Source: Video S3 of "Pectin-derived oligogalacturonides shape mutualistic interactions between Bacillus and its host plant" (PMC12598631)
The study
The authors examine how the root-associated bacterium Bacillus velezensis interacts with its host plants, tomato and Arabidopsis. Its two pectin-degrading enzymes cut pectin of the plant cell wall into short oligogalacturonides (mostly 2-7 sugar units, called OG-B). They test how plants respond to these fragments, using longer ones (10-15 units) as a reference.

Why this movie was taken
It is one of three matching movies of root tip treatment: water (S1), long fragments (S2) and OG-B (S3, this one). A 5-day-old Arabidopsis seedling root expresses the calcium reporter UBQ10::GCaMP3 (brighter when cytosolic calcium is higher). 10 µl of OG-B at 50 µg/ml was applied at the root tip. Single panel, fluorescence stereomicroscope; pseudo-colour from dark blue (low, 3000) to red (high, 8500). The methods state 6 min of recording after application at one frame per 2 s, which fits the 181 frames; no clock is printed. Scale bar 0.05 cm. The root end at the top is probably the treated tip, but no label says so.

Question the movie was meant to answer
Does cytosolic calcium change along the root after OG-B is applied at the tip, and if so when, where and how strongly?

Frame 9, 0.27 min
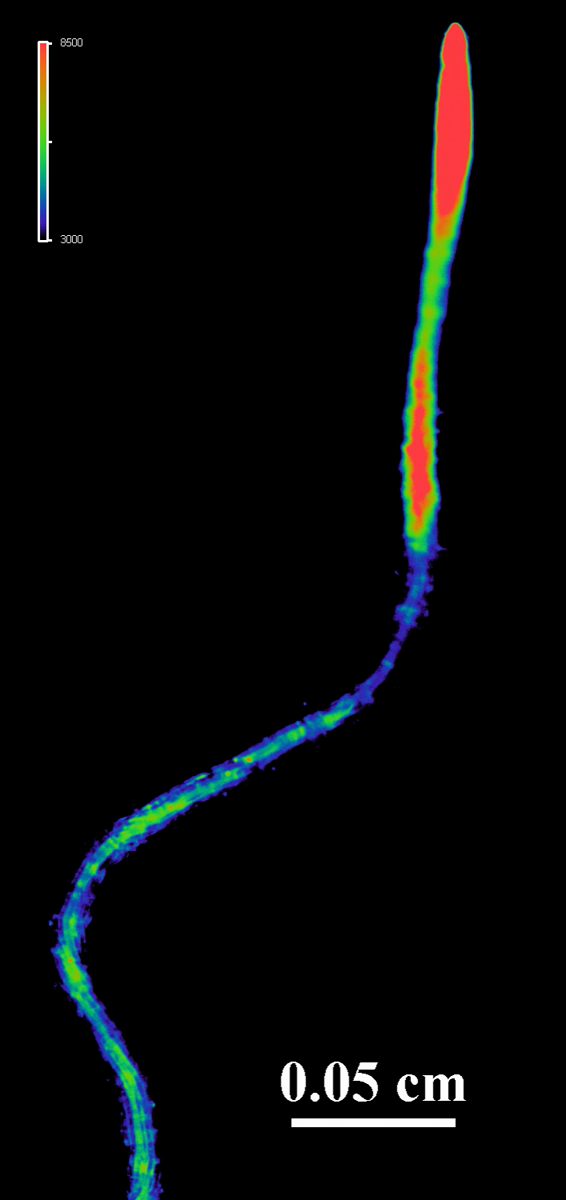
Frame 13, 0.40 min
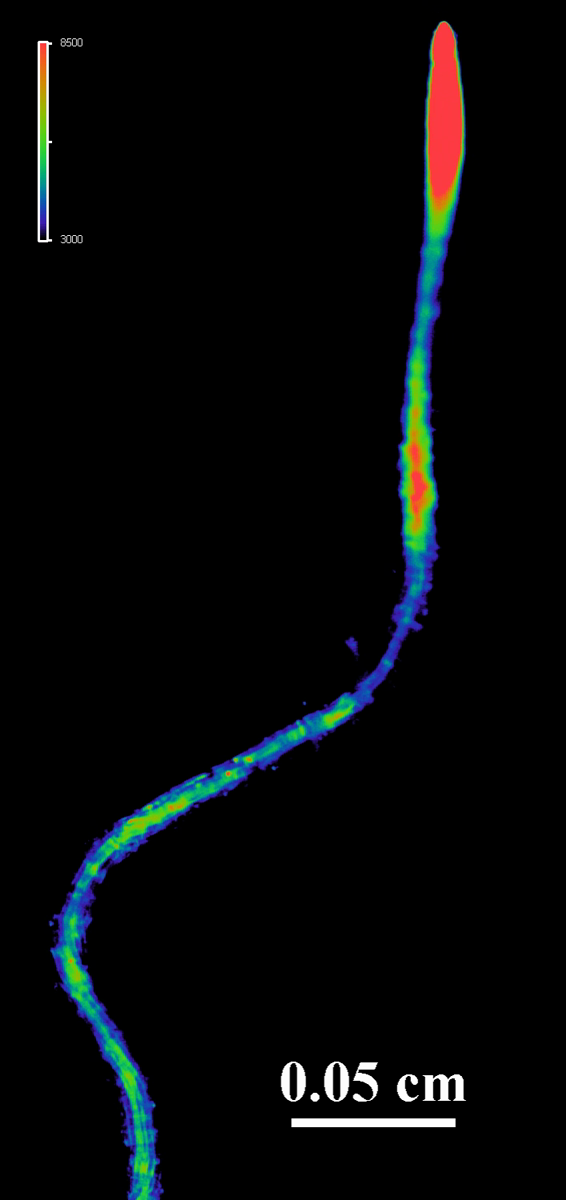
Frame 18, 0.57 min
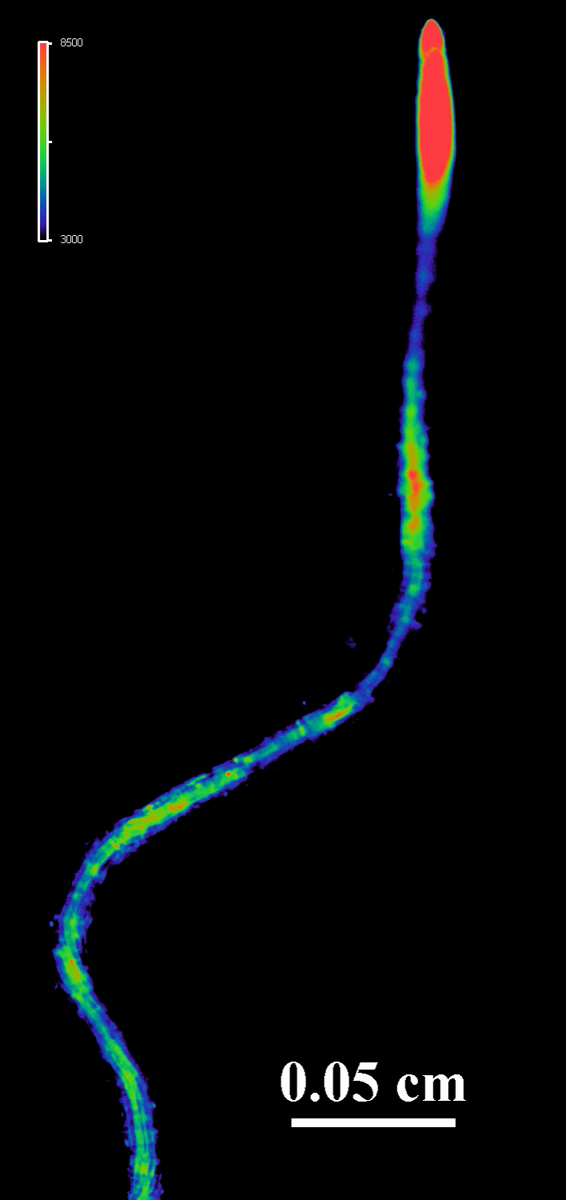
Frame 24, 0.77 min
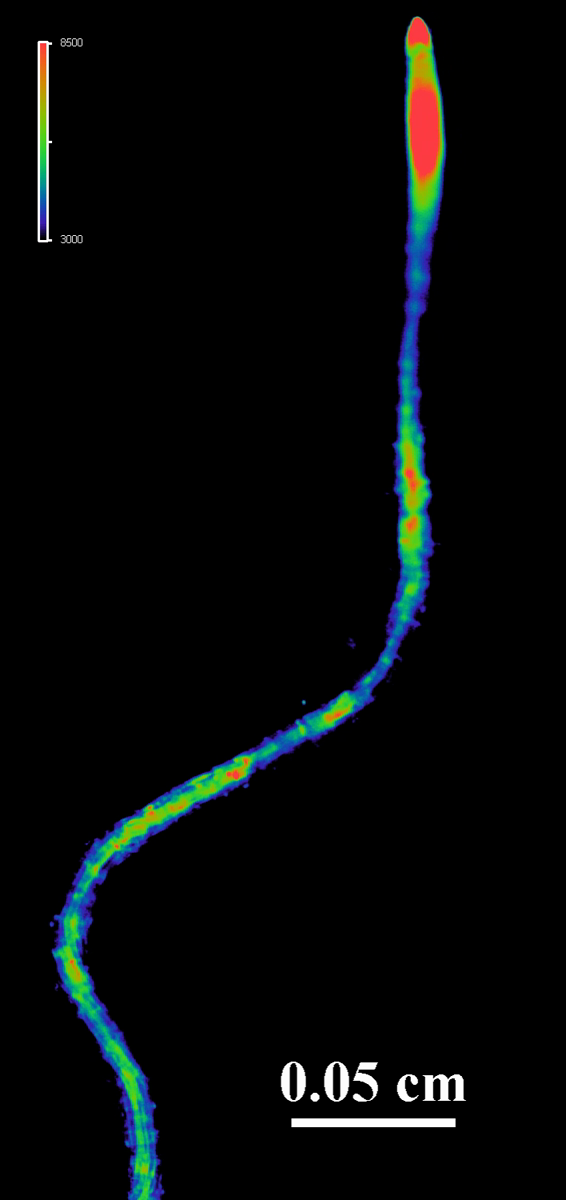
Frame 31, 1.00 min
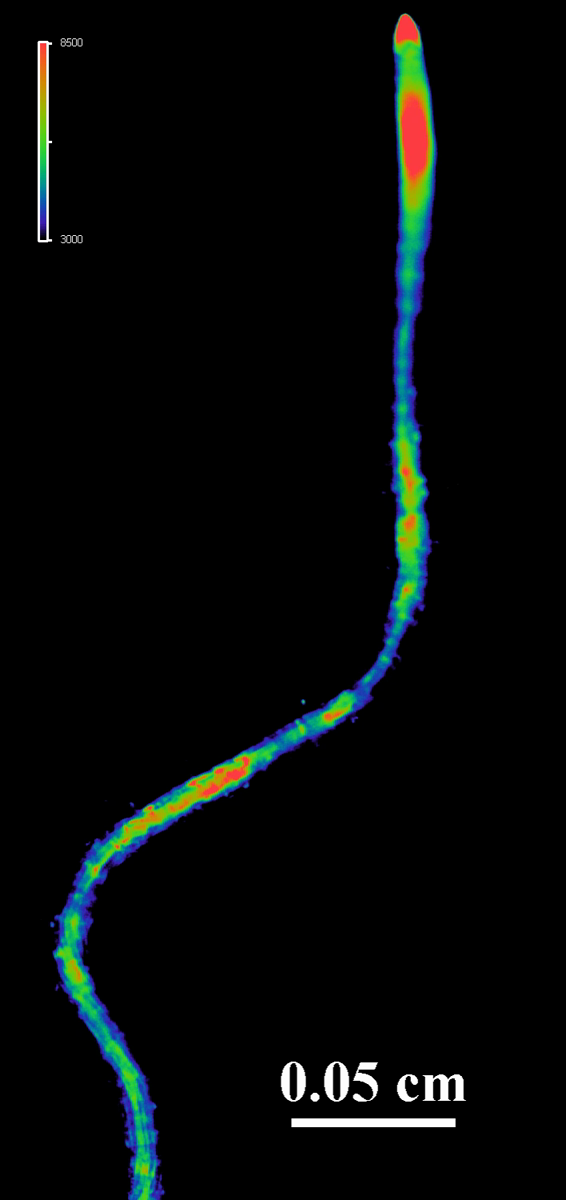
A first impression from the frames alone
A strong distant response appears beyond a weakly responding gap. Seen: mature cells at 2.2-3.0 mm begin to brighten by about 0.3-0.4 min and saturate at 2.5-2.75 mm by 1.0 min, while root at 1.9-2.1 mm rises only weakly and no earlier. The activity from the treated region also shifts slowly shootward, from about 1.3 to 1.6 mm by 1.0 min, without visibly crossing the gap. Inference: the signal may cross in inner tissue that gives little light, by pressure or electrical coupling in the vasculature, or through liquid touching the root again farther back. The gap may also simply hold less sensor or lie out of focus, since it is dim from frame 1. Early onset at a distance followed by slow local spread could mean a fast weak trigger and a slower local amplifier.

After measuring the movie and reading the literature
Distant root responds before a nearer stretch
In one Arabidopsis root given short pectin fragments at its tip, patches of mature root 2.1-2.9 mm away began to raise their calcium signal within 16 seconds, before a nearer stretch at 1.8-2.1 mm; no test in the movie tells liquid creeping along the root from a signal inside it.

The deciding tests cannot be run on these files: there is one root given OG-B, no barrier to liquid, no dye in the drop and no pre-treatment baseline. What follows describes that root.

The first reader saw mature root more than 2 mm behind the treated tip respond strongly beyond a weak gap. I converted colours to intensity and straightened the root. The order of onset is real here. At 16 s, 5 of 8 bins at 2.1-2.9 mm had risen by more than 10 %, against 0 of 3 at 1.8-2.1 mm, and the order survived six choices of background and reference, although the lead could be as short as 4 s. A larger rise then moved from 2.5 to 3.2 mm at about 15 um/s.

The weakness of the gap is less secure. It responds less than the root just tipward of it at every background tried. Against the distant root the deficit depends on camera background, which the display hides: 46 % against 76 % with none subtracted, but equal with 2500 subtracted. It also responds clearly, with a half-rise near that of the distant root.

The controls mostly speak against a general rule. With long fragments the same stretch responds strongly and before 2.3-2.9 mm, the reverse order; a weaker, later stretch appears instead at 3.2-3.35 mm. With water nothing rises beyond 2.1 mm, but that root starts bright there. Water does excite the tip at once and send a slow front to about 1.9 mm, so near-tip response and slow creep come with the drop. The full pattern is therefore 1 of 3 movies.

I favour a film of liquid reaching distal root, made uneven by contact, depth and tissue (about 50 %). Optical differences at the bend (25 %) and a fast internal trigger (20 %) remain. The root also shifts by several pixels as the drop arrives, which may explain the 2.15 mm step. None of these causes was tested.

The paper already plots the distant response, at 2.6 mm, for 10-12 roots (Fig. 3B), and mentions neither the gap nor the order in the parts I read. The nearest work I opened applied ATP to the apex and found later or smaller responses at 2.5 mm and across an air gap. What is left as new is one onset order in one root. Repeating it with an air gap and a dyed drop would settle whether it matters.

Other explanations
1. Fast internal trigger (vascular, hydraulic or electrical) plus slow local spread, about 20 %. For: distal patches lead a nearer stretch in 1 of 1 OG-B roots; apex-only ATP with an air gap gives later, smaller responses farther back, so internal passage is possible. Against: absent in S2, where the order is reversed; inner tissue not resolved; no liquid barrier; the 15 um/s front is far below vascular waves of 100-500 um/s, which could fit only the early step.

2. The stretch differs mainly optically (focus, embedding at the bend, less sensor, display floor), about 25 %. For: dim from frame 1; moves several pixels; its amplitude deficit against the distant root vanishes at assumed background 2500. Against: the similarly dim 1.6-1.8 mm responds more strongly at every background tested, and onset order survives all six settings, though the lead narrows to 4 s.

3. Movement or touch made the early distal step, about 5 %. For: jump at 2.15 mm at 10-12 s. Against: 2.5-2.8 mm brightens after most of its 2 px shift, and 3.4-4.0 mm as a whole rises only about 2 %. Refocusing cannot be excluded.

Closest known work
Nearest: PMC10286661 (opened). Same: GCaMP3 Arabidopsis roots; ATP raises calcium at the apex within 10 s and at 2.5 mm after a lag of about 50 s; apex-only ATP with an air gap gives smaller later rises over the gap and in the mature zone; the sub-apical region is partly autonomous. Differs: ATP not OGs, Pi-starved roots in the gap test, a wave described as diminishing. Left as new: only the order in one root, patches at 2.1-2.9 mm starting before 1.8-2.1 mm, after OG-B.

PMC6943698 (opened): apex ATP gives lower transients over an air gap and in the mature zone, after about 0.3-0.5 mm of untreated tissue. Same kind of distal response; a barrier was used there, none here.

PMC9586480 (opened): vascular calcium waves 100-500 um/s by bulk flow, local ones 10-100 times slower, consistent with diffusion. Same fast/slow idea; mostly leaves and cotyledons.

PMC7503278 (not opened, opening only): cell-type GCaMP3 in seedling roots.

PMC12598631 (source, opened): the 2.6 mm response only.

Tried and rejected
- "Weakly responding gap" relative to the distant root: not robust. At assumed background 2500 the peaks are equal (1.60 and 1.62), and the summed fold change is larger in the stretch than in the distant root (5.4 against 4.6).
- Onset order as a background or frame-1 effect: order held in 6 of 6 settings.
- Lamp or whole-frame change: 3.4-4.0 mm rose only about 2 % by 24-30 s.
- Movement: could explain 2.15 mm, not clearly 2.5-2.8 mm.
- One wave through the whole root: onsets are not ordered from 1.6 to 2.5 mm.
- A fixed anatomical gap: S2 responds strongly and early at 1.8-2.1 mm.
- Slow spread specific to OG-B: water has it.
- Not possible here: liquid barrier, dye, tissue resolution, repeat OG-B roots, pre-treatment baseline.
- A check stopped with an error after the main movie; the other movies were run in a check.

